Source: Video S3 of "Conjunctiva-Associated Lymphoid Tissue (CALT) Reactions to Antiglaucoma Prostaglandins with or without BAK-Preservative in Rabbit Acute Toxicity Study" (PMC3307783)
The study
The authors instil glaucoma eye drops, with or without the preservative benzalkonium chloride (BAK), into the eyes of albino rabbits (15 drops, 5 min apart) and examine CALT, the lymphoid follicles of the conjunctiva.

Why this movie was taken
It records one CALT follicle in a live rabbit 4 h after instillations of 0.005% BAK + bimatoprost, according to the caption. The printed name contains "LATA", which might point to latanoprost, so the treatment is not fully certain. Laser-scanning in vivo confocal microscopy (HRT II/Rostock Cornea Module), grey scale, no dye: brightness is reflected light. The authors read bright, hyperreflective cells as inflammatory cells. Single x-y view; the caption says depth is held at 0 µm (the most superficial layer), but the printed depth is blank. Frames are numbered 1 to 100; no clock or scale bar, frame interval not given. The paper's still images cover 400 × 400 µm. The objective was positioned by hand.

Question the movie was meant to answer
What bright cells are visible at the surface of the follicle and around it, how many, and where?

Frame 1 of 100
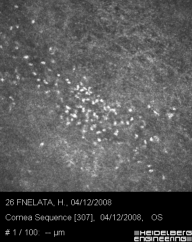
Conjunctiva-associated lymphoid tissue is an immune sampling station on the eye's surface. A thin epithelium covers a follicle packed with lymphocytes, along with antigen-presenting cells, and nearby vessels deliver and drain leukocytes. In mouse CALT, this epithelium passes particles and bacteria from the surface to the cells beneath (PMC3869694). BAK, a cationic detergent, can damage epithelial membranes and loosen junctions, and stressed epithelium releases signals that recruit leukocytes. The experiment asks how many presumed inflammatory cells occupy the follicle surface and its surroundings 4 h after repeated drops, and where they lie.

The tissue already holds a dense infiltrate: a little over a hundred hyperreflective cells, about half of them packed in one elongated patch, with looser cells trailing from both ends and few in the flanking tissue. Most are compact, round to oval and without long dendrites; if the field is 400 µm wide, they are about 10 µm across, which fits leukocytes. Reflectance cannot separate lymphocytes from granulocytes or immature dendritic cells. Around them, no epithelial borders resolve, and a faint fibrillar texture suggests that part of the plane may cut subepithelial matrix. The patch probably marks the follicle's dome or edge, but one optical section cannot settle this, nor, without an untreated baseline, how many cells the drops recruited.

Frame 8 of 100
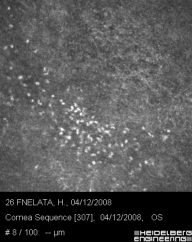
The infiltrate holds its arrangement: the leukocyte-like cells keep their neighbours, spacing and compact shapes while the whole tissue slides under the objective. Recognisable landmarks, such as the elongated cell beside the patch, the small ring-like group in the sparse trail and the pairs at the patch's tip, travel together with the surrounding texture, so this is eye or objective movement, not cell migration. Slight differences in shift across the field fit movement during the scan.

This shared motion suggests that the cells are lodged in tissue; cells carried in blood or tear film would probably drift past their neighbours. It does not show that they are immobile: crawling leukocytes in other tissues cover roughly 10 µm per minute, and these few frames probably span only seconds.

The shift exposes at least one more bright cell along the sparse trail, while cells at the opposite end leave view. Neither is recruitment or loss, and small brightness changes in individual cells probably reflect slight focus shifts.

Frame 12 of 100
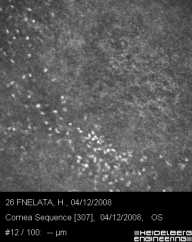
The infiltrate extends well beyond the dense patch. As the tissue slides on, about fifteen more leukocyte-like cells enter view past the sparse end, so what I called a trail is better described as a broad zone of scattered cells. These cells are newly exposed, not newly recruited: the tissue has shifted roughly 70 µm, if the field is 400 µm wide, and patch and scatter kept their spacing throughout.

The scattered cells are mostly single and compact, like those in the patch, while the neighbouring fibrillar tissue stays almost free of them. This contrast could be a real compartment boundary, with leukocytes held in or over the follicle and few in the adjoining matrix. Equally, a flat section through a domed surface could cut the cell-rich layer only along a band.

The elongated cell has dimmed and the ring-like group now shows mainly two spots, probably a slight depth change. Total cell counts therefore depend on field and focus.

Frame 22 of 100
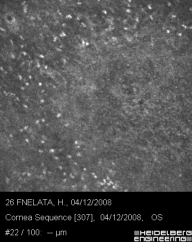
The infiltrate now looks like an arc bordering a cell-poor domain, rather than a patch with a trail. The tissue slid roughly 100 µm further, if the field is 400 µm wide, exposing several dozen leukocyte-like cells that continue the scattered zone around the far side of the fibrillar area. Cells already in view kept their spacing, so none of this is recruitment, and most of the dense patch simply left the field.

This weakens my reading of the cell-poor tissue as flanking matrix: it could be the follicle's interior, with leukocytes gathered around its margin. A plane cutting a dome would also give a curved band, by crossing a superficial cell-rich layer only on the slopes. The cells are unevenly spread along the arc, so a count from one field would misrepresent the follicle.

Beyond the arc lies a dark round profile, about 10–15 µm across, in a hazy reflective halo. It could be a small vessel in cross-section, an epithelial opening, or a goblet cell, which in human conjunctiva appears as a large bright oval around a darker nucleus (PMC11529254); without visible flow, I cannot tell.

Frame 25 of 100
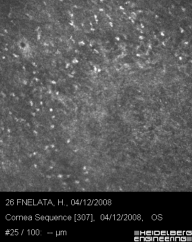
The infiltrate is a broad zone outside the cell-poor domain rather than a thin rim. The tissue slid roughly 60 µm more, steadily, if the field is 400 µm wide, and exposed perhaps twenty leukocyte-like cells on the arc's outer side, so bright cells now reach about 140 µm from its edge. The last of the dense patch left view. Familiar pairs and singles kept their spacing, so again there is no sign of recruitment or migration.

Several of the newly exposed cells are short rods or small chains rather than round. The slide per frame is too small to stretch them this much, so they could be leukocytes squeezed between fibres, immature dendritic cells or touching neighbours; reflectance cannot decide.

The dark round profile travels with the tissue and keeps its uneven reflective halo, so it is a fixed structure. A small vessel, epithelial opening or goblet cell all remain possible.

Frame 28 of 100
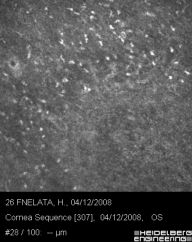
The infiltrate keeps its architecture: single cells, pairs and the bent rods beside the cell-poor domain all shift together, about 45 µm if the field is 400 µm wide, so the tissue is still sliding under the objective. No leukocyte visibly changes place among its neighbours.

The slide exposes about a dozen more bright cells on the outer side, extending the zone to roughly 170 µm from the cell-poor edge. Bright cells are patchier at this new margin, but I cannot tell whether the infiltrate thins or the plane leaves its layer.

The short rods keep their shape and point in different directions, which a single scan distortion would not produce, so elongation is probably real. Squeezed leukocytes, immature dendritic cells and touching pairs all remain possible.

Beside a chain of bright cells, a rounded body with a bright rim and paler interior, roughly 15 µm across, is now clearer. It could be a larger cell, perhaps a goblet cell, or cells clustered in a ring; a slight focus change probably sharpened it.

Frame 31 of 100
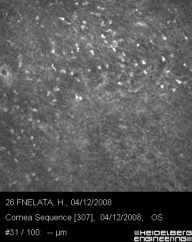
The infiltrate is unchanged in this interval. Cells at the cell-poor edge, in the middle of the zone and beside the dark round profile all shift by the same 25 µm or so, if the field is 400 µm wide. The slide has slowed and become uneven, as expected of eye or objective movement. Neighbours keep their spacing to within 2–3 µm, too little to show crawling over what are probably seconds.

About half a dozen bright cells enter along the outer and lateral margins, several of them faint. The infiltrate now reaches nearly 200 µm from the cell-poor domain, but fading cells could equally mean the plane is leaving their layer.

The rounded body keeps its bright rim and paler interior, and measures closer to 10 × 15 µm. Its persistence makes a chance focus effect less likely. A goblet cell, or a larger cell with a leukocyte against it, both fit. The dark round profile still shows no visible flow.

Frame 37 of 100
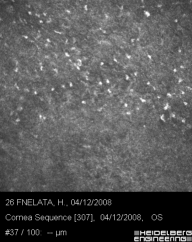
The infiltrate continues laterally along the cell-poor domain and thickens locally at its edge. About a dozen leukocyte-like cells enter along that side, including a tight group of round, angular and curved bodies right at the boundary. They could be leukocytes held at a follicle margin, or simply a place where the plane cuts the cell-rich layer more fully. The group is separate from the dense patch that left view earlier: following the slide places that patch about 350 µm away, across the cell-poor domain, if the field is 400 µm wide. Leukocytes therefore crowd at more than one point on the domain's edge.

Other crisp bright cells enter on the outer side, about 250 µm from the cell-poor edge, so the fading I noted at the outer margin was not the infiltrate's end. One is notably large, perhaps two touching cells.

None of this shows recruitment: known cells keep their spacing while the tissue slides roughly 85 µm, in uneven steps. The rounded body keeps its bright rim; the dark round profile has left view, its identity unresolved.

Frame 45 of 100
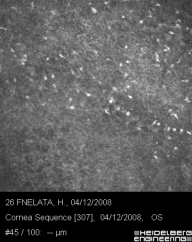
The infiltrate continues along the edge of the cell-poor domain, where some leukocyte-like cells lie in file. Roughly 25 bright cells enter on the lateral side; beyond the tight boundary group, four or five form a row about 15 µm apart. They could be following a vessel wall, a fibre bundle or the follicle margin. They slide with the tissue, which argues against cells carried in flow, and no vessel lumen is visible.

A few more cells lie 40–60 µm past this row, toward the cell-poor side, so the boundary either bends there or is not sharp. Farther out, short rods stack against each other; closely packed or touching cells would explain this.

The tissue slides about 115 µm, if the field is 400 µm wide, in uneven steps with a change of direction, as eye or hand movement would produce. The boundary group and the rounded body keep their form; several cells dim, probably through slight depth change. Again, nothing shows recruitment or crawling.

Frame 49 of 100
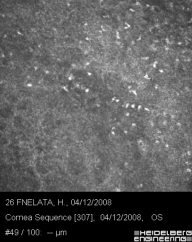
The infiltrate turns along the lateral flank of the cell-poor domain, which supports a bent boundary over a merely blurred one. About 15 leukocyte-like cells, some faint, come into view beyond the file, scattered from its level down past the domain's side. They fit leukocytes gathered around a follicle's margin, but a plane grazing a dome could draw the same curve.

The file now shows its far end: four cells over about 45 µm, with a pair just before them. No lumen appears, so a short gap between fibres or chance alignment is as plausible as a vessel wall.

One three-pointed body, about 15 µm across, keeps its short projections as it moves. An immature dendritic cell is possible, as are touching leukocytes. Farther along the flank, a hazy granular body could be a cell cluster slightly out of focus.

The tissue slides roughly 100 µm, if the field is 400 µm wide, in uneven steps. Known cells keep their neighbours, so the added cells are exposed, not recruited.

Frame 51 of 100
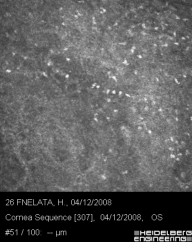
The infiltrate gathers into another compact group on the lateral flank of the cell-poor domain. The three cells at the edge of view earlier now prove to be part of a cluster of about eight to ten, within roughly 40 µm if the field is 400 µm wide. Leukocytes could be held there by local adhesion or chemokines, or the plane may cut the cell-rich layer more fully.

Beside the cluster lies a dark rounded area, perhaps 35 µm across, with a small pale body inside. It could be a vessel with a cell in it, an epithelial opening or a gap in the matrix; one view cannot decide. A hooked cell, about 15 µm long, also enters, and could be a leukocyte bending between fibres.

A few bright cells lie well inside the bend, so the domain is cell-poor rather than empty. The hazy body has lost its granular detail, probably through focus. The tissue slides about 50 µm, slowing, and known cells keep their neighbours: still no recruitment or crawling.

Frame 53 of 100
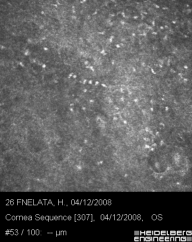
The infiltrate continues past the lateral flank, and the compact leukocyte group now proves to border a larger structure. What I described as one dark rounded area is part of a pair of adjoining rounded profiles, about 80 µm across together if the field is 400 µm wide. One is dark, about 40 µm wide, with a small pale body; its neighbour holds a larger granular body, and reflective material partly rims both.

The small body keeps its place within its rim to within a few micrometres as the tissue slides about 50 µm, which argues against a cell carried in blood flow. The profiles are too large for ordinary surface epithelial cells, reported at 10–15 µm in human conjunctiva. They better match conjunctival microcysts, which hold reflective material inside a dark ring and look granular or empty in different planes (PMC11529254). A mucous crypt or vessel remains possible. Leukocytes may gather beside it, but adjacency does not show attraction.

Roughly eight more bright cells enter laterally. Known cells keep their spacing, so they are exposed, not recruited.

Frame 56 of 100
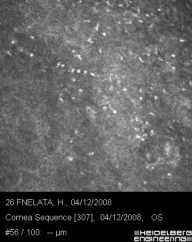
The infiltrate keeps its arrangement, while the paired rounded profiles beside the compact group are now cut at what is probably a different depth. Over these frames the dark profile loses its sharp rim and contrast, and its pale body blurs. The two profiles come to look like one enclosure, about 80 µm wide if the field is 400 µm, with granular material inside and a continuous reflective band along one side. This slightly favours a shared microcyst or crypt holding cells or mucus over two separate ones, but real remodelling in so few frames is unlikely and blurring alone could erase the boundary.

Fine lines become clearer in the cell-poor domain, one forming a narrow loop about 20 µm wide. They could be matrix fibres or partial epithelial borders, which a depth change would also reveal.

The tissue slides roughly 30 µm in uneven steps. The file, hooked cell and compact group move with it, so the half-dozen or so bright cells entering at the edges are exposed, not recruited.

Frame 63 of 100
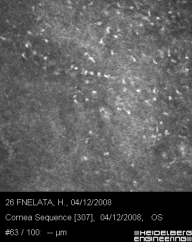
The infiltrate keeps its arrangement, and the cells of the file stay within about 2 µm of their relative spacing while the tissue slides some 25–30 µm, if the field is 400 µm wide. The slide is slow at first, then faster. About half a dozen leukocyte-like cells enter along the cell-poor domain's edge, exposed rather than recruited.

The clearest changes look like depth changes. In the compact group several bodies dim while a short rod sharpens; stacked leukocytes would behave this way. The hazy body regains its granules, which fits a cell cluster better than diffuse mucus. An elongated body, roughly 18 µm long with a brighter end, also stands out and could be a squeezed leukocyte, immature dendritic cell or two touching cells.

The enclosure's reflective band breaks up and its small pale body is distinct again, so the single enclosure I favoured earlier was probably focus-dependent. One or two microcysts, or a crypt, remain open. The narrow loop has faded from the cell-poor domain, leaving its identity unresolved.

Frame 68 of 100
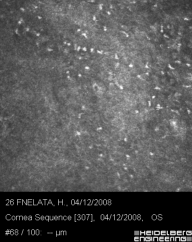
The leukocyte-like cells keep their arrangement and become sparser farther along the flank. Beyond the paired profiles, about half a dozen come into view singly, apart from a loose group of three or four within roughly 30 µm if the field is 400 µm wide. A local thinning of the infiltrate, or a plane leaving its layer, would both explain this. The file, the elongated body and cells more than 150 µm away slide together by about 50 µm, with small sideways reversals, so these cells are exposed, not recruited.

Within the compact group, one short rod brightens while two neighbours fade, again as leukocytes at different depths would behave. The hazy body now shows a small dark spot inside a granular rim about 20 µm across. This weakens the simple cell-cluster reading: a goblet cell, or cells around a small opening, fits too. In the paired profiles, the granular body brightens as the rim fades, leaving their identity open.

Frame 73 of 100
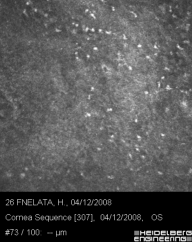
The infiltrate keeps its arrangement, and the half-dozen or so leukocyte-like cells entering beyond the sparse flank are exposed, not recruited. Most are dim and blurred, so cells do continue past the thinning, but their abundance there depends on whether the plane is leaving their layer. One is familiar: the large bright body that lay beside the tip of the opening patch returns, so the view is closing a loop around the cell-poor domain.

Known cells slide about 45 µm, if the field is 400 µm wide, slowly and then faster, with a sideways reversal. Cells scanned later shift about 5 µm farther sideways, in step with their place in the scan, which fits tissue motion during scanning, not crawling.

The hazy body keeps its dark spot and granular rim throughout, making a chance focus effect less likely; a goblet cell or small opening both fit. A fine, beaded arc now reappears along the dark profile, running from the compact group. Those leukocytes probably lie against its wall, though whether that wall belongs to a microcyst or a crypt remains open. Stacked bodies in the group merge, probably through a slight depth change.

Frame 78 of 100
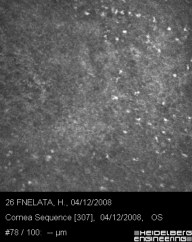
The view rejoins the outskirts of the opening patch on a third side of the cell-poor domain. About ten leukocyte-like cells enter opposite the file, many of them dim, and make a sparse band roughly 300 µm from it, if the field is 400 µm wide. Several are not new: the large bright body and the cells around it repeat, in the same arrangement, those beside the tip of the patch at frame 1. The domain is therefore encircled on these sides, as expected of a follicle with leukocytes around its margin, though a plane cutting a dome could also explain it.

The cells are exposed, not recruited: known cells slide about 70 µm in uneven steps and keep their neighbours. Those scanned later again lag sideways by about 5 µm, which fits motion during scanning.

More of the domain's interior is exposed too, including an irregular reflective strand that could be matrix or a vessel wall. The hazy body's dark spot fades at the end, probably through focus. The compact group and paired profiles have left view, so microcyst and crypt remain unresolved.

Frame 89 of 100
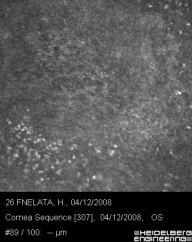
The opening patch returns, met from its other side, so the view has circled the cell-poor domain. As known cells slide together by about 130 µm, if the field is 400 µm wide, roughly 70–80 compact leukocyte-like cells enter beyond the dim ones, many nearly touching. They repeat frame 1 cell by cell, including the elongated cell and the large body at the tip, so they must not be counted again.

This return tests movement over most of the recording. After allowing for smooth scan distortion, more than four in five bright bodies lie within 6 µm of their old place among their neighbours. No crawling or recruitment is detectable, but the recording may span only seconds: this type of microscope can take about 30 frames per second (PMC13316519), and immune cells in mouse CALT move about 8 µm per minute (PMC3869694).

The crowd stops fairly abruptly along an oblique edge, with almost no bright cells inside, as expected of leukocytes around a follicle's margin; a plane grazing a dome could draw the same edge. The reflective strand in the domain resolves into fine streaks, favouring matrix fibres over a vessel wall. The hazy body's dark spot returned before it left view, so its fading was probably focus.

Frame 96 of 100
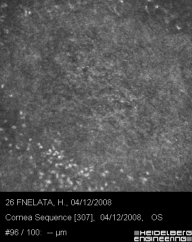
The infiltrate's ring is retraced. Past the opening patch, about 15 leukocyte-like cells come back into view; they are the loose trail seen at its end in the first frames. A few singles and pairs, some blurred, appear on the side of the cell-poor domain opposite the patch, where the arc had been crossed before. With the flank and file seen since, they form an uneven, broken ring around an interior roughly 300 by 400 µm, if the field is 400 µm wide. A domed follicle fits this well, but either leukocytes held at its margin or a plane cutting its cell-rich slopes could draw the ring.

The interior stays almost free of bright cells wherever the view has crossed it, while the ring is dense at the patch and sparse elsewhere. Leukocytes are thus unevenly distributed around one domain, rather than in separate patches.

The patch's edge and neighbouring groups keep their spacing as the tissue slides about 85 µm, slowly and then faster, so the returning cells are re-exposed, not recruited. A fine line beside the patch travels with it, probably a matrix fibre.

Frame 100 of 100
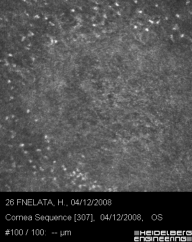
The infiltrate borders the cell-poor domain on three sides within one field, which links edges previously pieced together across moving views. The side opposite the opening patch is a zone of roughly 40 leukocyte-like cells, mostly round or short rods, continuing down the flank to the patch. It is the arc crossed at frame 22, cell by cell: about nine in ten bright bodies there lie within 6 µm of their old place among their neighbours. They are re-exposed, not recruited, and should not be counted twice. The tissue slides about 80 µm, if the field is 400 µm wide, almost all of it in the first two frames, then nearly stops.

The clear interior measures about 270 µm between these two edges, its shorter axis. This supports a rounded, follicle-like domain, with the fourth side, outside this view, already seen as the lateral flank. In this movie alone, marginal leukocytes and a plane cutting a dome's slopes both remain possible. The movie shows abundant, unevenly distributed bright cells around a nearly clear interior, but cannot establish their identity or response to treatment.

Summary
CALT is an immune station: in mouse, its epithelium passes surface particles and bacteria to lymphoid tissue below (PMC3869694), and leukocytes gather there after irritation. This movie shows the infiltrate's layout, not its formation. No clock is printed, so times are frame numbers.

At frame 1 a little over a hundred leukocyte-like cells are in view, about half in one dense patch. As eye or objective movement slides the tissue, frames 8–37 expose scattered cells curving around a cell-poor domain. Frames 45–68 follow its lateral flank, with a file, a compact group and sparser cells. By frames 73–78 the view rejoins the patch's outskirts, at frame 89 the patch itself, and at frame 100 the arc of frame 22.

The view therefore circled one domain. On return, more than four in five bright bodies lay within 6 µm of their old place among their neighbours, so neither crawling nor recruitment was detected. The instrument can take about 30 frames per second (PMC13316519); if so, the movie lasts only seconds, too short to see crawling.

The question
The movie answers partly. Bright cells are mostly compact, round to oval or short rods, roughly 10 µm across if the field is 400 µm wide, without obvious long dendrites. This fits leukocytes, but reflectance cannot give their type. Counting the circuit once gives roughly 200–400 cells over about 0.5 mm², depending on how faint a body is accepted. Nearly all surround the cell-poor domain, at about 500–900 per mm²; its interior holds few or none (at most about 100 per mm²). On the scale of related rabbit work this is slight infiltration inside and pronounced outside; that study reported moderate infiltration around follicles after bimatoprost with 0.005% BAK and no activation after saline (PMC2731833). Companion Video S1, labelled 0.02% BAK with latanoprost, shows a broader, more tightly packed ring.

No untreated follicle was available here. Companion Video S4 shows this same follicle, yet its caption gives 0.015% BAK, so the treatment label is inconsistent and cause cannot be assigned.

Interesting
1. Leukocyte-like cells ring an interior roughly 300 by 400 µm. Video S4 matches the patch and the file's neighbourhood here, and scans deeper: beneath the clear domain lies a rounded, fibre-ringed follicle. The patch's tip stays in place as the focus descends, and the centre is nearly clear in the first planes too. This favours cells gathered around and over the follicle's margin above a plane merely cutting a dome, with moderate confidence, since depth is unprinted. Adhesion or chemokines could hold them there, which is a guess. Sections stained for CD45 and lymphocyte markers would test it.

2. Cells keep their arrangement across the whole loop, including a file of four about 15 µm apart (frames 51, 68). This suggests lodging in tissue, not transport in blood or tears, fairly confidently. Crawling remains possible: mouse CALT cells move about 8 µm per minute (PMC3869694). A vessel or fibre guiding the file is a guess. Timed imaging over 30 minutes with a vessel dye would test both.

3. The paired profiles beside the compact group (frames 53–73), a dark ring around a pale body and a granular neighbour, resemble the conjunctival microcysts described in people (PMC11529254). A granular body with a dark spot (frame 68) and a dark round profile (frame 28) could be goblet cells, openings or vessels. Confidence is low. Mucin staining and a fluorescent tracer in the tear film, followed by sectioning, would separate these possibilities.

